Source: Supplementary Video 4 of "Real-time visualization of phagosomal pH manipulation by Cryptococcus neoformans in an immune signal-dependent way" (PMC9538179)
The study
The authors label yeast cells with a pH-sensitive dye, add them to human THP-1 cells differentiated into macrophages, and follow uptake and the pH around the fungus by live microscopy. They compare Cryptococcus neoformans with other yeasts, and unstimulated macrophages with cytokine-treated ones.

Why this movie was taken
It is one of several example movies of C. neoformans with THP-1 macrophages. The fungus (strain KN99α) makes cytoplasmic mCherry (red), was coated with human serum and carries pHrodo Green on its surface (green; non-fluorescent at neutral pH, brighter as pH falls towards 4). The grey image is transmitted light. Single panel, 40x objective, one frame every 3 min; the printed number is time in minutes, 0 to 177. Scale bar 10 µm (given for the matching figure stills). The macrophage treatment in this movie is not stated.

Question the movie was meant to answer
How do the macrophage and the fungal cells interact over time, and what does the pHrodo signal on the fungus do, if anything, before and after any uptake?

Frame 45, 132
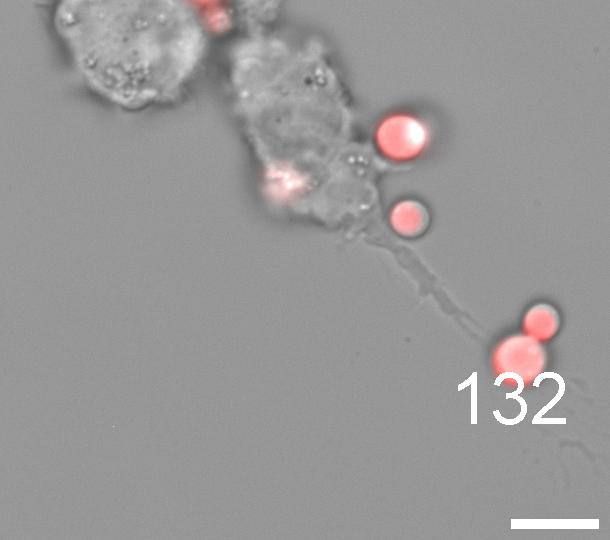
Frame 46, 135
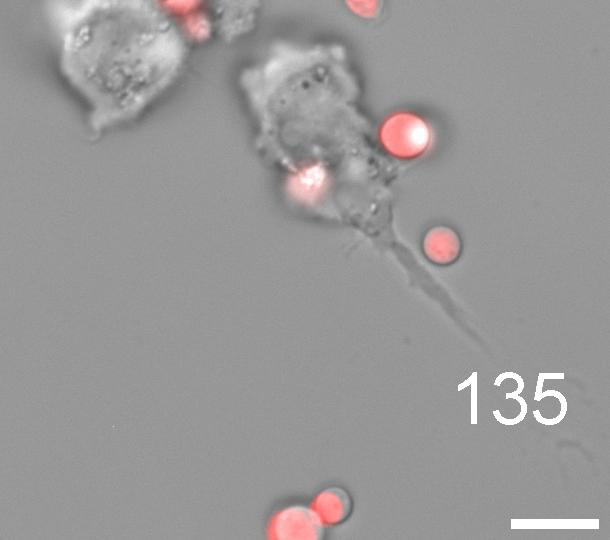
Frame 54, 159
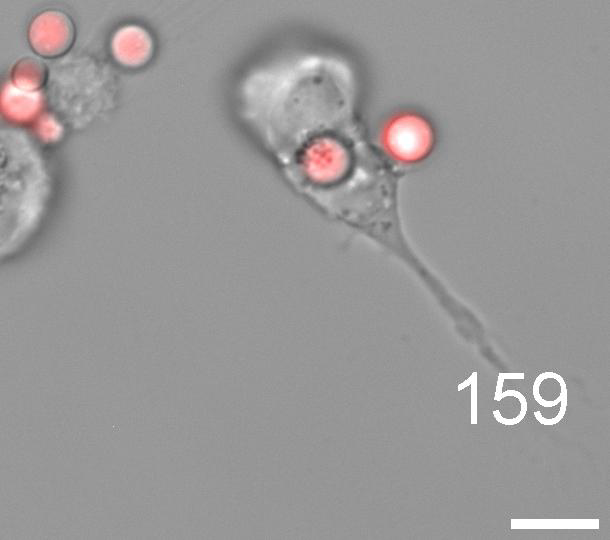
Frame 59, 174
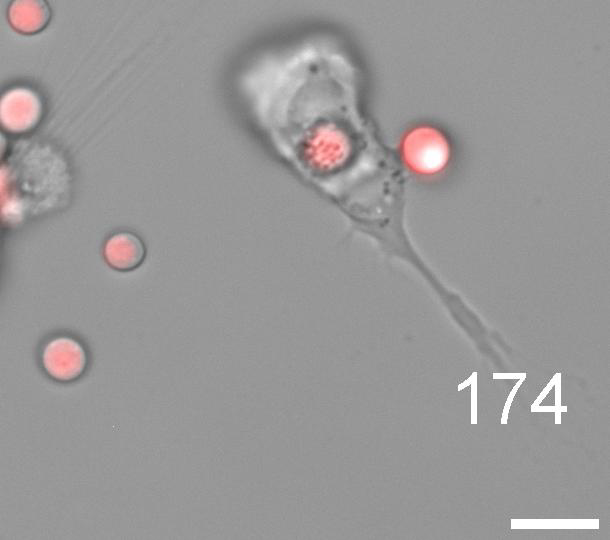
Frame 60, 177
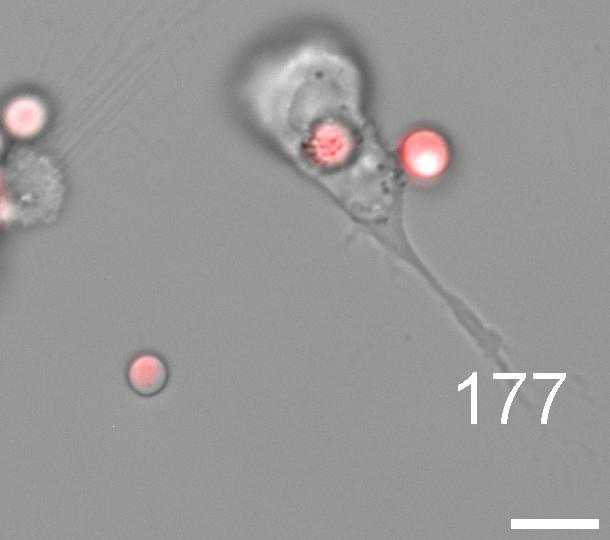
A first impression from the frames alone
A yeast that best fits being inside the cell shows no pHrodo signal for over half an hour. Frames show the yeast in focus within the outline from about 141-144 min, with a dark rim and overlying granules, and no pHrodo signal to 177 min. Established knowledge: bead phagosomes acidify within 15-30 min, and the companion movie cited in the notes shows the assay can report acid. Inference: delayed or blocked maturation, a leaky compartment, incomplete sealing, or poor dye loading on this yeast. From 57 to about 132 min the overlay is dominated by bright transmitted glare, which could hide a weak signal, so the firm negative is the late window only.

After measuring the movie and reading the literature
Swallowed fungus never reports an acid compartment
One Cryptococcus cell (1 of 1 followed), wrapped by a macrophage at about 40 minutes, shows no measurable signal from its acid-sensing dye in any frame clear enough to judge, up to 177 minutes, which is exactly what the source paper presents this movie as an example of.

What could not be tested comes first. There is no raw dye channel, no acid challenge of this yeast, no outside-only stain and no z-stack, and nothing in this movie ever turns green. The claim covers one yeast in one movie.

A macrophage tows a serum-coated Cryptococcus cell, then raises a ring of membrane around it at 39-45 min. By 48-51 min the yeast lies over the cell body. At 57-63 min it is a defocused spot mostly outside the adherent outline, then a bright, often pink patch on the same flank, and from about 141 min it is back in focus with a dark rim and granules across it.

In 13 of 13 late frames its green excess is negligible: mean -0.46, against 0.25 (SD 0.56) on other red yeasts. The same measure catches clear cases: Video 2 climbs from about zero at 66 min to 53 at 90 min, and one yeast in Video 8 climbs from about 2 at 102 min to 43 at 126 min and drops back by 174 min. Video 6 also turns green after uptake. Ten per cent of Video 2's final signal would have been visible here, if display scales match. Frames at 42-54 min are dark too. Between 57 and 138 min glare and defocus wash out even the red, so the first reader's caution there was right.

The paper says the same thing. The file is captioned as the example of 'behavior 3', phagosomes that never acidify, and Fig. 1D puts white, nonfluorescent arrows on this yeast. Such events are 11 of 42 in unstimulated macrophages and up to 47.5% in IL-4-treated ones. Where the dye lights and stays lit, the paper's mean delay is 23 min; here about 130 min pass.

Seen: wrapping, then no signal in the readable frames. Untested: sealing, dye on this yeast, and cause. The first reader listed delay, block, leak, poor sealing and poor dye loading; all remain. Poor sealing gains some weight from the 57-63 min frames. A long delay is real elsewhere: the Video 8 yeast lights up to about 65 min after first overlapping its macrophage, though its entry time is unclear. An early leak is not favoured as a general cause, as galectin-3 marks few phagosomes before 8 h. The authors also leave the compartment as a question mark.

Verdict: correctly seen, and the stated point of the movie.

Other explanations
1. Incomplete sealing, or yeast held on or under the cell: about 15%. For: outside the adherent outline, defocused, in 3 frames (57-63 min); no outside-only marker. Against: complete membrane ring at 42-45 min; granules over the yeast late; a raised part of the cell body could carry it over the outline.
2. Poorly dyed yeast, or display scaling that hides weak green: about 12%. For: no green object in the movie; overlay only; Fig. S1C brightness is visibly uneven. Against: labelled C. neoformans brighten at pH 5 in Fig. S1C and the flow control in Fig. S3 shifts as a population, with a low tail.
3. Acid gained and lost during the glare (behavior 2): about 3%. For: 57-138 min cannot be judged well. Against: white arrow at 132 min.
4. Simply late, beyond the movie: a variant within the best explanation. For: one Video 8 yeast overlaps a flat macrophage from about 39 min, stays dark to 102 min and lights at 105-108 min; its exact entry time is unclear, so a lag of up to about 65 min. Against: here about 130 min; paper's mean is 22.8 +/- 12.7 min for behavior 1.
Mechanisms, undecided: early leak is not favoured in general, since galectin-3 marks under 1% of phagosomes at 1 h and about 2.5% at 4 h in Fig. 4B (the text says about 5% in 2-3 h); capsule buffering; stalled maturation.

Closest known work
PMC9538179 (source, opened): same movie, same yeast, same conclusion. All that is left as new is a pixel measurement with a detection limit and the note on the 57-63 min position.
PMC11050866 (opened, passages): nearest independent work; pHrodo Green-labelled C. neoformans in J774 macrophages scored as acidic or non-acidic over 2 h; differs in host cell and question (yeast age).
PMC9302974 (opened, passages): stochastic acidification of cryptococcal phagosomes in relation to escape; not this event.
PMC6200979 (search abstract only, not opened): capsule modulates phagosomal pH; a possible mechanism.

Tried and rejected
A first automatic red-blob tracker lost the yeast after frame 16; those later rows are discarded and replaced by hand-placed points with local refinement from frame 44. Repeated frames: none (frame-to-frame difference 2.6-6.7). A faint hidden green rim was looked for in G-B maps and not found. Continuity through the glare was re-inspected: a bright patch, often pink, stays at the same rear-left flank through frames 22-46, but this is by eye and red is nearly absent in some frames.

